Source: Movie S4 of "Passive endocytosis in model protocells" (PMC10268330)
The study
The authors make giant vesicles from oleic acid/oleate, a simple fatty acid, as models of primitive cells. There are no living cells. They test how the vesicles respond when their volume is reduced by a hyperosmotic shock and their membrane area is increased by adding oleate micelles, and compare this with simulations.

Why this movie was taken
It is one of six similar real-time movies (S3–S8, sharing one caption) of vesicles receiving both stimuli together. Vesicles contain 1 mM HPTS (green), a water-soluble, membrane-impermeable dye that marks the enclosed solution; the membrane is not labelled. They were diluted in dye-free buffer (50 mM Na-bicine, 200 mM glucose) and settled on the chamber bottom. Then 2 µl of 500 mM Na-bicine with 25 mM oleate micelles was pipetted into the well (150 µl), near the vesicles. Epifluorescence, single panel, field 111 × 111 µm. The movie is described as real-time; no clock or scale bar is printed in the frames seen, and the frame interval and moment of addition are not given.

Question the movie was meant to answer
Does the shape or internal appearance of the vesicles change after the combined stimulus, and if so, how and how fast?

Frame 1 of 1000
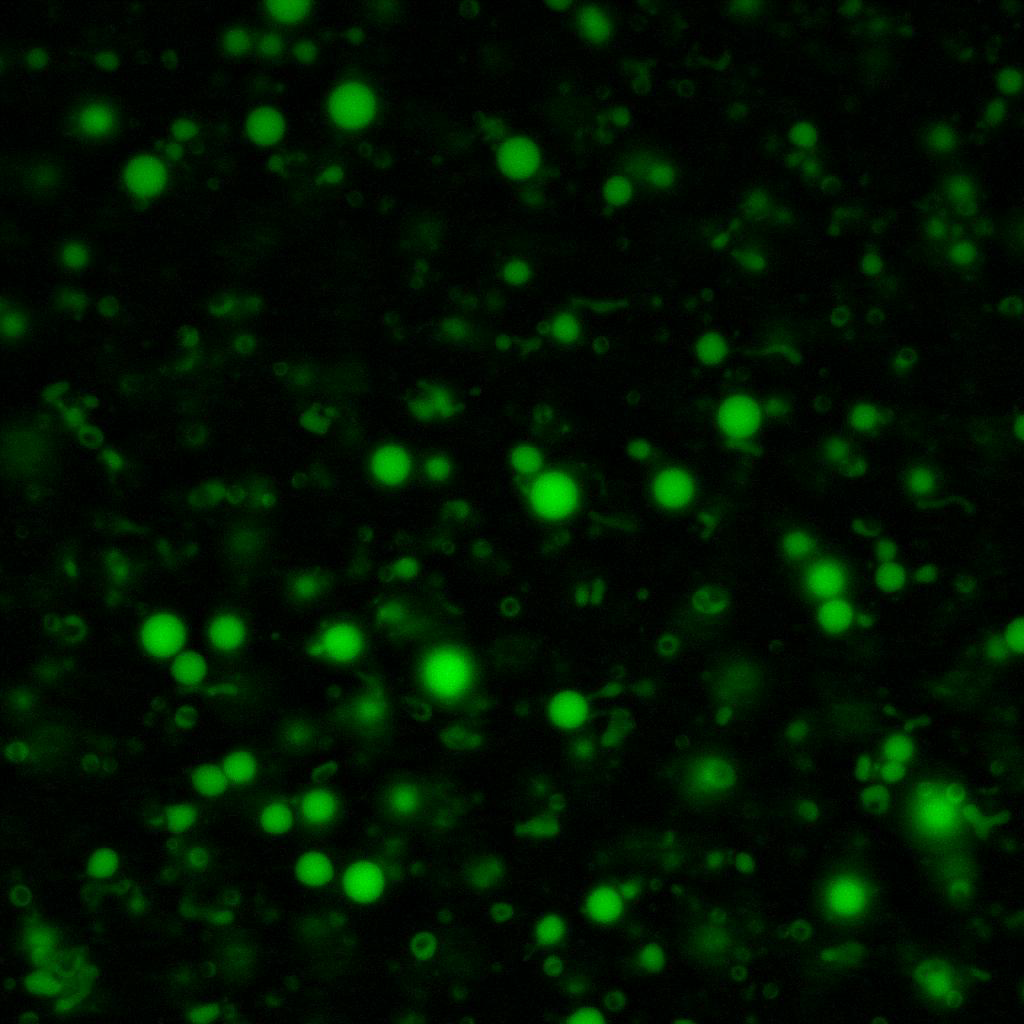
These giant vesicles are closed bilayers of oleic acid and oleate, with no proteins or metabolism, so their shape depends on membrane area, enclosed volume and bending elasticity. Water crosses the bilayer readily, while HPTS stays trapped and reports the space each vesicle encloses. The added Na-bicine should draw water out, and the oleate micelles should supply amphiphile that inserts into the membrane; fatty acids are known from other work to flip rapidly between leaflets. Less volume and more area leave surplus membrane, which must bend inward, flatten, extend or bud. Full mixing would dilute the small addition about 75-fold, so the vesicles probably meet a stronger, transient local pulse.

At present most of the larger vesicles, up to about 5 µm across, are round and evenly filled, brightest where the dye-filled lumen is thickest, so they have little visible excess area. The dark surroundings indicate that they retain their dye. The population is mixed, however: many small vesicles appear as rings with dim centres, consistent with flattened, cup-shaped or dye-free-cored forms, and others are tubular. These already have low volume for their area, probably from preparation or dilution, although earlier exposure to the stimulus cannot be excluded. The large spheres are therefore the clearest baseline for a response.

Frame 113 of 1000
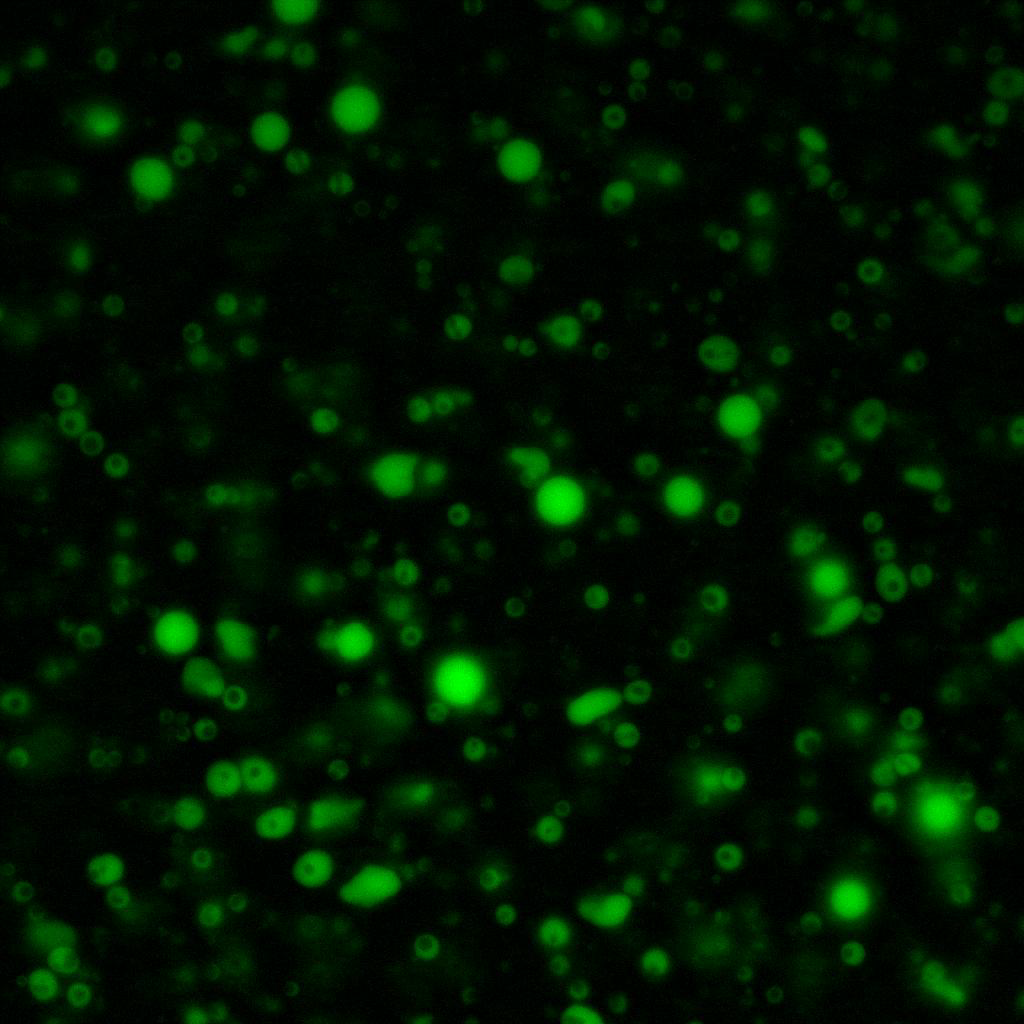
The vesicles are gaining surplus membrane relative to their volume, and it makes them flatten first and then bend inward. Tubules go first: they shorten, broaden into dim sheets or discs and then curl into compact rings with dim centres, so almost none remain. Medium-sized spheres follow, stretching into teardrops, wedges or ellipsoids. Several also become broader and dimmer while their total HPTS signal changes little, so the same lumen is being spread into a thinner slab. One of about 3 µm covers about 1.8 times its starting area at frame 75, at about 60% of its brightness, and then shows two dark spots. Some, like the touching pair at lower left, have already rounded up with a dark central spot. The spot is probably dye-free outside solution in an invagination (a stomatocyte), though a biconcave disc or sealed inner compartment could look similar here. In other work, fatty acid vesicles given a pH jump pass from prolate to oblate to stomatocyte to sphere (PMC9224789), the order suggested here.

The largest vesicles remain round, even beside deformed smaller neighbours, so size probably matters more than local exposure: water loss and amphiphile uptake scale with area, changing small vesicles proportionally faster. Amphiphile held in the outer leaflet would favour outward tubes, so the inward bending suggests rapid flip-flop or a preference for inward curvature. Bright lumens and dark surroundings argue against widespread rupture.

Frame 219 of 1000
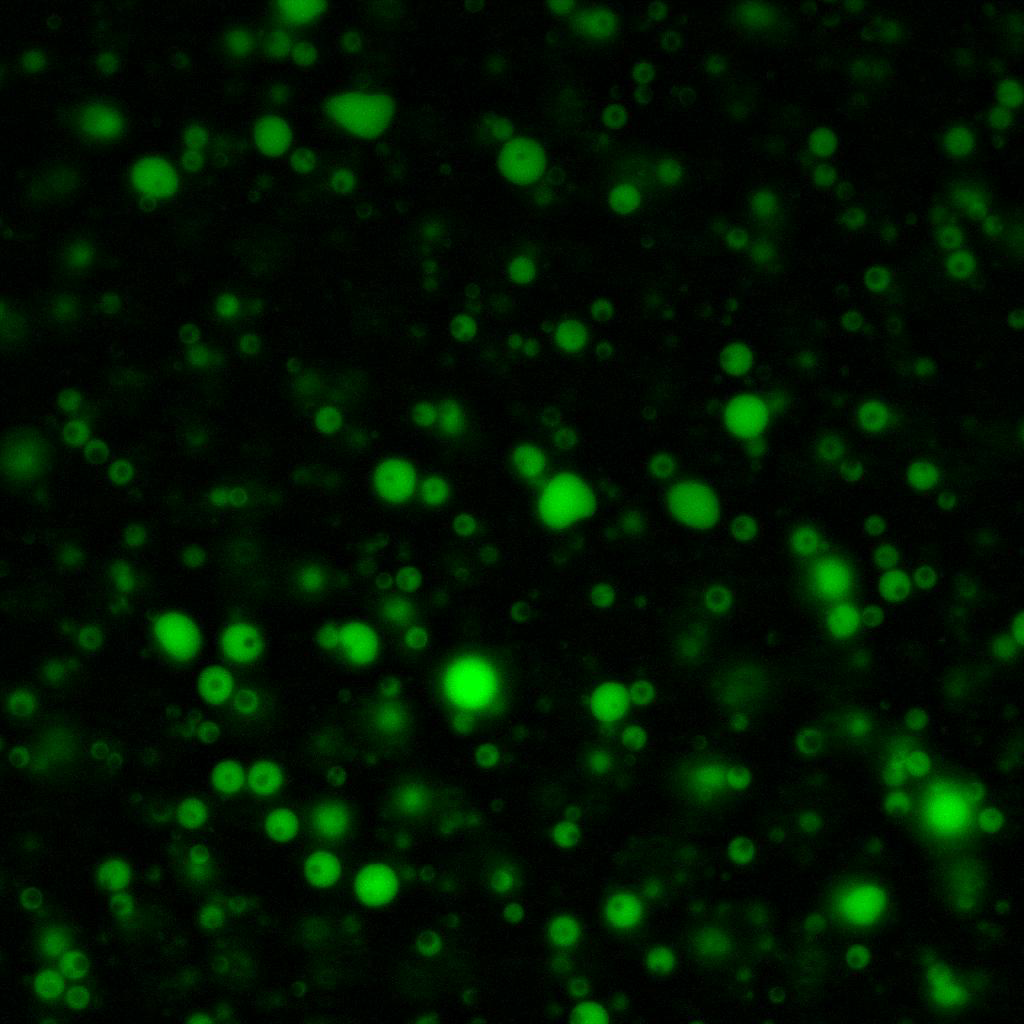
The volume-to-area imbalance is now reaching the larger vesicles, while medium-sized ones finish folding inward. Most of the earlier teardrops and ellipsoids have become round again, many with a dark central or off-centre spot. This probably isn't recovered volume alone: an inward pocket can hold the surplus membrane while the outer contour rounds up. In the former wedge at lower left, one half thins to a dim sheet and a dark spot appears within that thin part, favouring invagination of a flattened wall; whether a neck forms and seals is unresolved, because the vesicle then blurs.

Several formerly spherical large vesicles now stretch into ellipsoids or a wedge. They flatten as well as lengthen: the one right of centre covers nearly half as much area again as at the start and is about a fifth dimmer, too wide for a simple cigar shape. A large vesicle at upper left, below and to the side of the wedge, briefly grows a pointed corner, then rounds with a small dark spot, so flattening followed by pocket formation fits the prolate-oblate-stomatocyte route. Vesicles wider than 4 µm that deform begin to do so at around frame 170, against around frame 60 for those below 3.5 µm. This supports size-dependent timing, but some large spheres stay round and similar-sized ones differ, so starting surplus or local exposure probably matters too. Lumens remain bright, so HPTS is largely retained.

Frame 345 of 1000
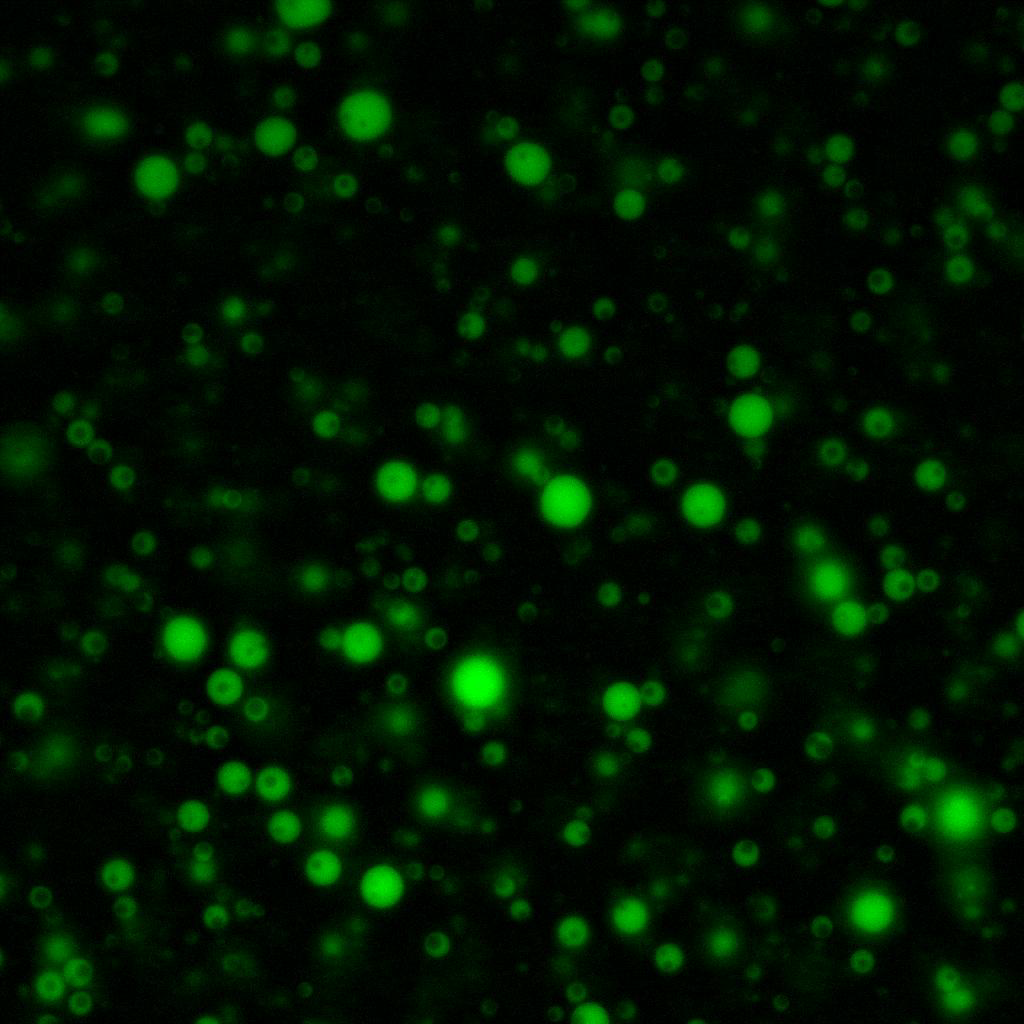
The larger vesicles are now finishing the shape change that smaller ones made earlier, rounding up as they probably store surplus membrane inside. The wedge near the top and most other stretched large vesicles have become round, with no visible splitting or collapse. Flattening peaks before this: at about frame 250 the top vesicle covers nearly 40% more area than at the start and is 20% dimmer, then it narrows and brightens again. The central wedge has a nearly round outline by about frame 265, but it is then at its broadest, about 30% above its starting area, and dimmer, so it is probably a disc seen face-on; it narrows towards a sphere only afterwards.

Small dark spots appear in this interval: in the former ellipsoid right of centre by about frame 257, while it is still flattened, and in the top vesicle by about frame 285. They are consistent with narrow pockets or enclosed compartments of dye-free solution, and the top vesicle has at least two. The central former wedge shows no clear spot, so an out-of-focus pocket, regained water or lost membrane cannot be excluded there.

In several smaller vesicles the dark region now lies off-centre. That would fit inner compartments that sealed and drift through the lumen, but rotation of a still-open cup could look the same. A few vesicles remain elongated, including a blurred one at upper left, so the response is still asynchronous. Bright lumens show that rounding occurs without wholesale HPTS loss.

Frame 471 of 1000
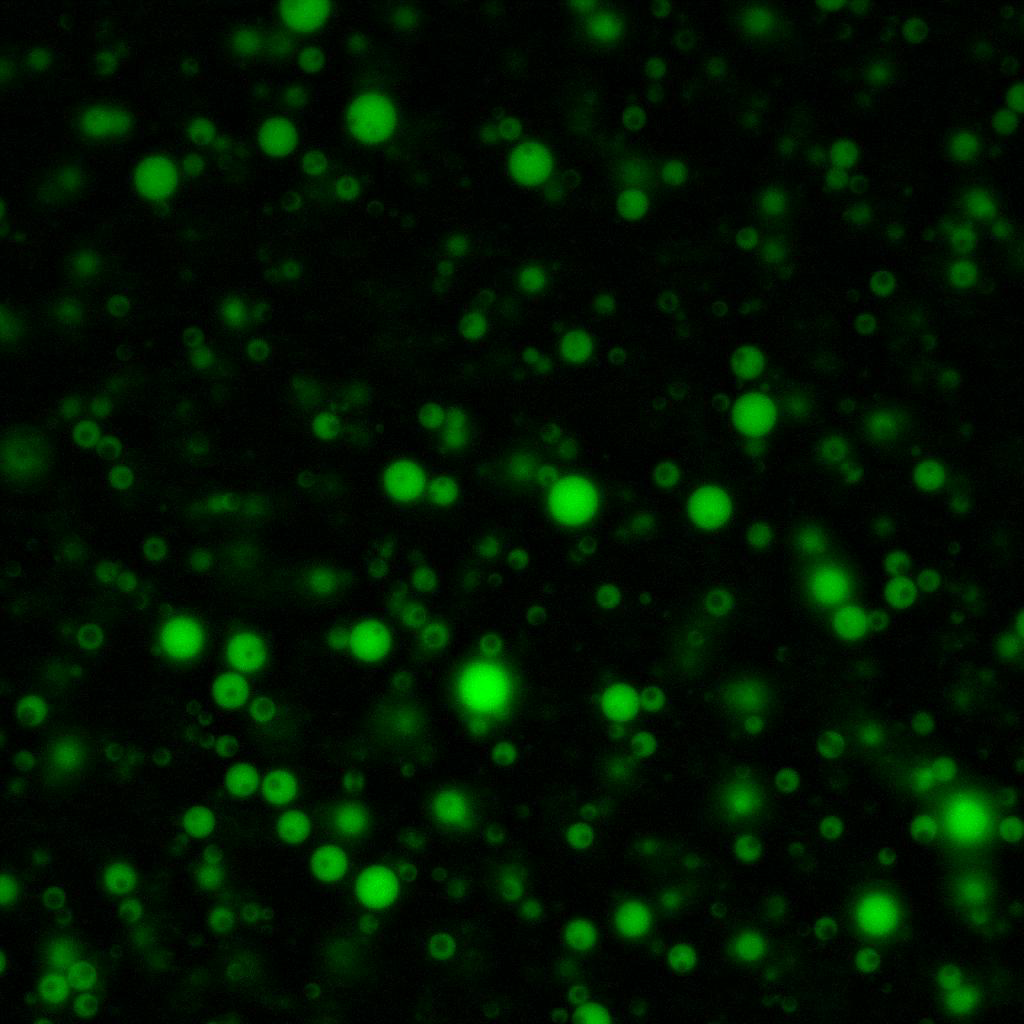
The vesicles have largely reached a new, slowly changing shape state: the fast flattening and rounding have ended, and no large sphere visibly deforms, splits or collapses over this interval. This suggests that water loss and amphiphile uptake have nearly run their course as the local pulse dilutes, with the surplus membrane probably held in inward pockets.

Dark regions persist in many small and medium-sized vesicles, and small ones remain in several large vesicles. The large vesicle near the top holds at least two: one stays close to its rim while another shifts and at times looks double. One vesicle can therefore form more than one pocket, and a single large cup cannot explain this one. Elsewhere a single spot that shifts while the outer contour stays round still fits either a drifting sealed compartment or a rotating open cup. The lasting contrast shows that HPTS isn't detectably crossing the membrane into these regions.

The blurred elongated vesicle at upper left is the main exception: it lengthens and now looks two-lobed, perhaps a dumbbell with a waist or two touching vesicles, but no separation is seen. Elsewhere, small vesicles mostly drift past settled larger ones, probably through residual flow and Brownian motion.

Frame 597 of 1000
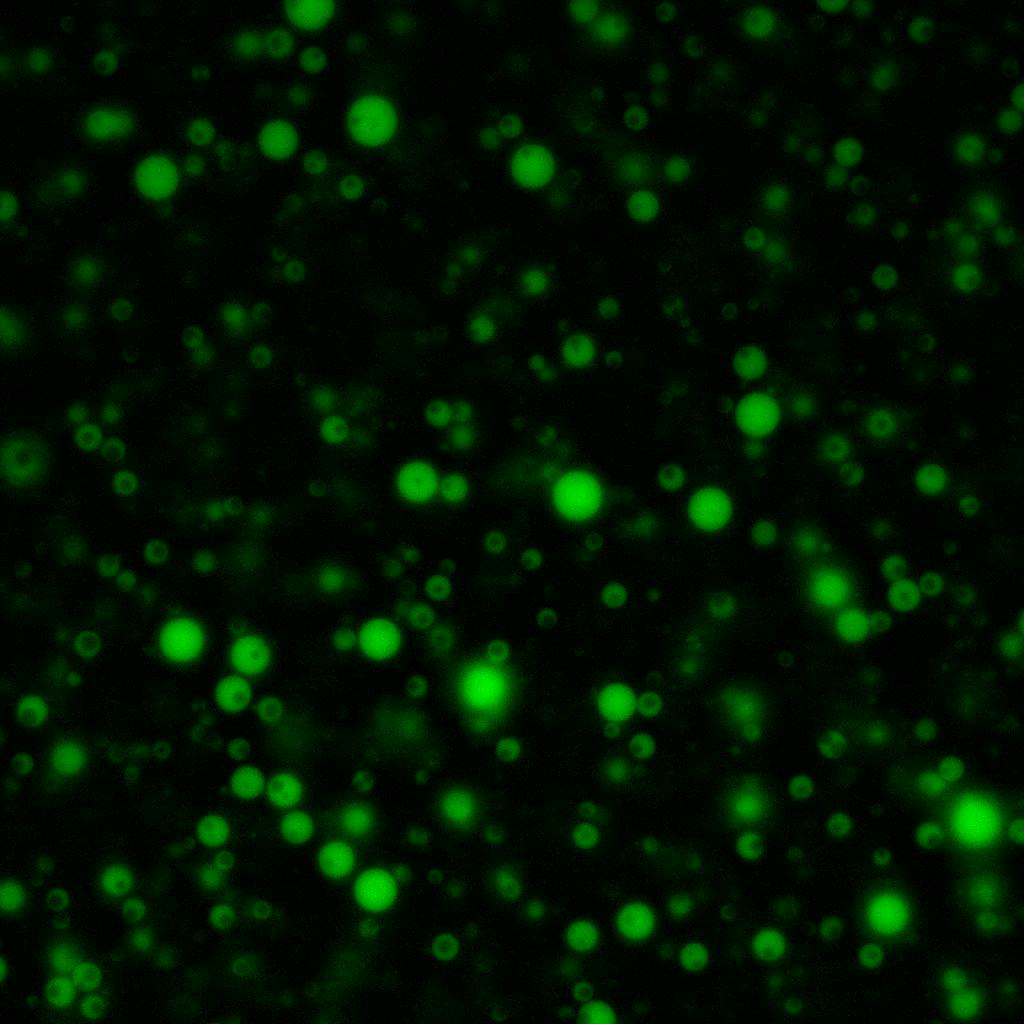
The vesicles hold their new shapes over this interval. No large vesicle elongates, splits or bursts, so neither water loss nor amphiphile uptake is now fast enough to drive visible remodelling. If outside osmolarity stays raised and the inserted oleate remains in the bilayer, nothing pushes the surplus membrane back out.

The dark regions are still mobile. In the lower vesicle of the touching pair left of centre, the spot moves from near the middle toward the rim while the outline stays round. This keeps both a drifting sealed compartment and a turning open cup possible, although a spot repeatedly wandering through the lumen would favour sealing.

The large blurred vesicle at the far left now shows a clear dim centre. A fainter dim patch was already present there by about frame 301, so this is better read as an existing pocket that shifted or settled into focus than as a late invagination. The elongated vesicle at upper left remains undivided. Bright lumens and persistently dark interiors show continued HPTS retention.

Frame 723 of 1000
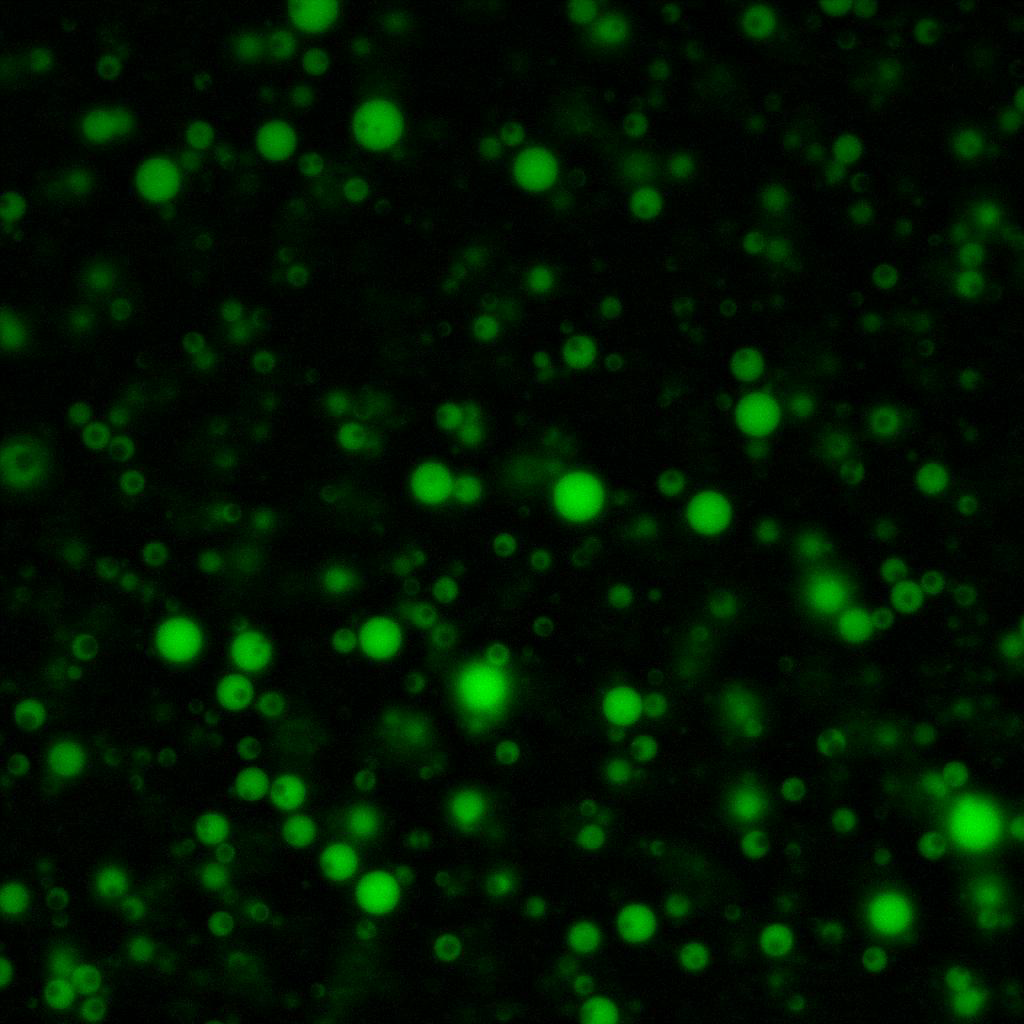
The vesicles remain in their remodelled state, with trapped volume and membrane area probably close to balance under the new conditions. No large vesicle visibly buds, bursts or returns to an elongated form, and many dark regions persist without clear overall growth or shrinkage. This argues against rapid ongoing water exchange, and against HPTS leaking into these spaces.

The dark regions keep moving inside round outlines. In the touching pair left of centre, the upper vesicle's spot shifts toward its rim, while its neighbour's stays off-centre and moves only slightly. The small spot in the large vesicle at mid-left becomes hard to see, probably because it moved out of focus rather than disappeared. These motions still fit either free inner compartments or turning open cups.

The elongated vesicle at upper left now shows two unequal lobes and a clearer waist. It could be a dumbbell or an adhering pair; its lobes stay together, so division is not shown.

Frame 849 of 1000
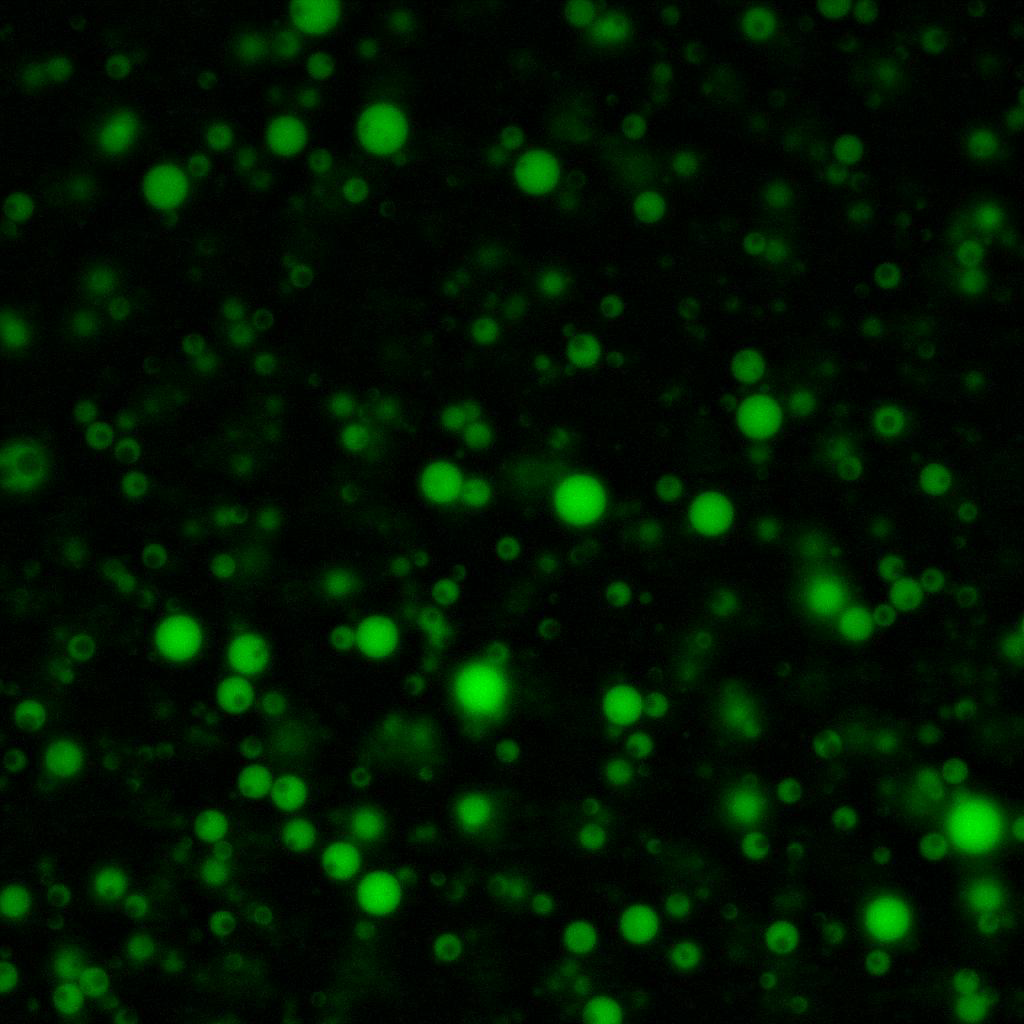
The vesicles remain in their remodelled state, and the added membrane shows no sign of driving a second round of shape change. Large spheres keep their outlines and bright lumens, so any remaining water exchange or oleate uptake is too slow or too small to deform them visibly.

The elongated vesicle at upper left has turned, and its blurred outline has become a shorter oval with little visible waist. It may have tilted partly out of the focal plane, or its neck may have widened as the lobes rounded together. Either way, the lobes have not separated, so the clearer waist seen earlier was not progress toward division.

Dark regions persist in round vesicles: in the touching pair at lower left, the upper vesicle's spot now sits near its lower rim, while its neighbour's moves only slightly. Thermal motion of sealed compartments or turning of open cups could explain this. Their persistence shows continued exclusion of HPTS, but not whether the necks have closed.

